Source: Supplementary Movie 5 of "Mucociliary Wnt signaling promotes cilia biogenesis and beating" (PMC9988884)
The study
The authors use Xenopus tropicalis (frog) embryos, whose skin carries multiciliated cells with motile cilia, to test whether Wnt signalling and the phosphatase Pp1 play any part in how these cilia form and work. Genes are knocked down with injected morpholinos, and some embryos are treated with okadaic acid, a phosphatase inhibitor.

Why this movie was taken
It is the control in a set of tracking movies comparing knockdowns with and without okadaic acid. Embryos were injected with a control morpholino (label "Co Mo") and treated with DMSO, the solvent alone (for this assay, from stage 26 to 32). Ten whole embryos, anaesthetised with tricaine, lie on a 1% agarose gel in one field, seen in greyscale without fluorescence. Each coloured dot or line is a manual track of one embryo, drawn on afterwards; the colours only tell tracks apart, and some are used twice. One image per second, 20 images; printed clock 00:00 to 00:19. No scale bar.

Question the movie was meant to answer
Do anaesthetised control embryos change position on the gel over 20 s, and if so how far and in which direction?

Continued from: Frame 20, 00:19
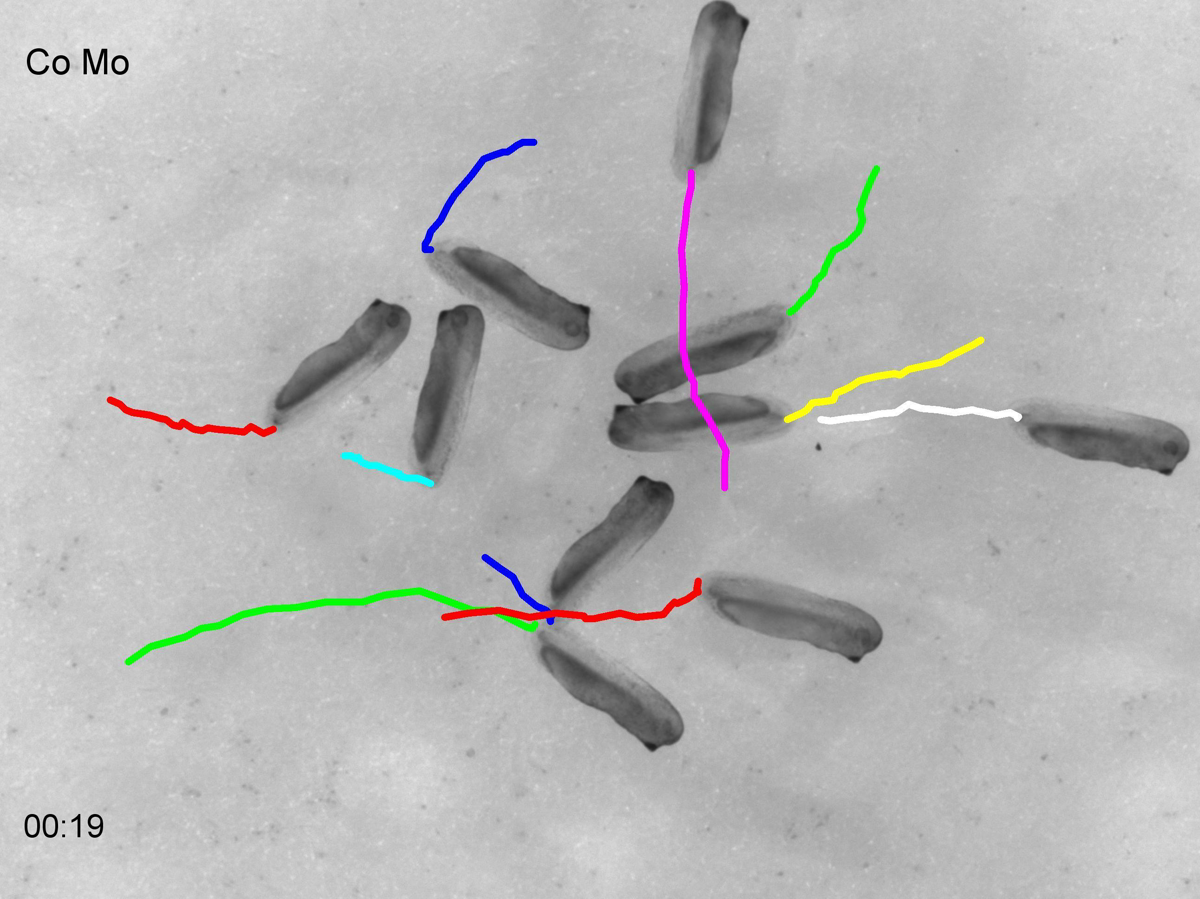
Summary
The ciliated epidermis of each control embryo probably acts as a gliding motor: polarised multiciliated cells drive fluid tailward, and the reaction pushes the embryo head-first. *Xenopus* tadpoles are known to glide over agar on their skin cilia, and half-injected ones with impaired cilia stop when laid on the injected side (PMC6168554). Tricaine should silence nerve and muscle, and the bodies make no swimming strokes. Seven embryos were gliding by 00:03, while three mainly swung their tails around nearly fixed heads, probably held by cement-gland mucus.

From 00:03 the upper member of a close pair pressed into a third embryo, which shifted sideways, was clear by 00:12 and ran nearly straight until 00:19. The lower-left glider sped up from about 0.09 to 0.17 body lengths per second by 00:10, slowed from 00:14 and stopped by 00:18. It was turning about 2° per second from the start; passing a neighbour's tail sharpened that curve. The former leader stalled and restarted, then slowly turned. The far-right embryo had almost halted by 00:18. The lower pivoter stopped at about 00:05 and the uppermost by 00:17, its back against or nearly against a neighbour's head. Uneven adhesion, contact or changing ciliary output could explain these pauses.

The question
Yes, control embryos change position, and the movie answers this clearly. Comparing 00:00 with 00:19, the seven gliders made net advances of about 0.8 to 2.2 body lengths, mostly head-first. The three pivoters turned by roughly 30°, 35° and 55° with at most 0.2 body length of head travel; their tail tracks, up to about 0.8 body length, overstate gliding. There is no shared direction: neighbours move in opposite directions past fixed debris, which argues against drift. In the matching ccny/l1-knockdown movie with DMSO, nine measured embryos moved only about 0 to 0.2 body length, so lying on the gel does not by itself produce such travel. Absolute distance is unavailable without a scale bar. Cilia are unresolved, so the cause is inferred, and this control alone says nothing about Wnt or Pp1.

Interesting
Nine of ten embryos make a net turn toward their cement-gland (ventral) side, leftward or rightward depending on the flank they lie on. The exception is the pair's upper member, which is in contact; two of the nine, the pushed embryo and the pair's lower member, turn only about 10° and first wavered. In the paper's wild-type control movie at least six embryos also curve ventrally, though their bodies are bent that way. Ciliary thrust may act dorsal to the centre of drag. I am fairly confident of the pattern, less so of the cause. Test: track isolated embryos on each flank while mapping flow with beads.

The five embryos apparently lying on the left flank made the five largest net advances; the five on the right include all three pivoters. Chance and crowding are the likelier explanation, because in the wild-type control movie the farthest traveller appears to lie on its right flank. Test: flip the same embryos and count multiciliated cells on both flanks.

Gliders pause at different times, even without neighbours (far right, 00:15 to 00:19). Local adhesion or fluctuating beating could explain this. The pauses are clear, the cause is not. Test: high-speed ciliary imaging during pauses, with cement glands removed or gel coating varied.

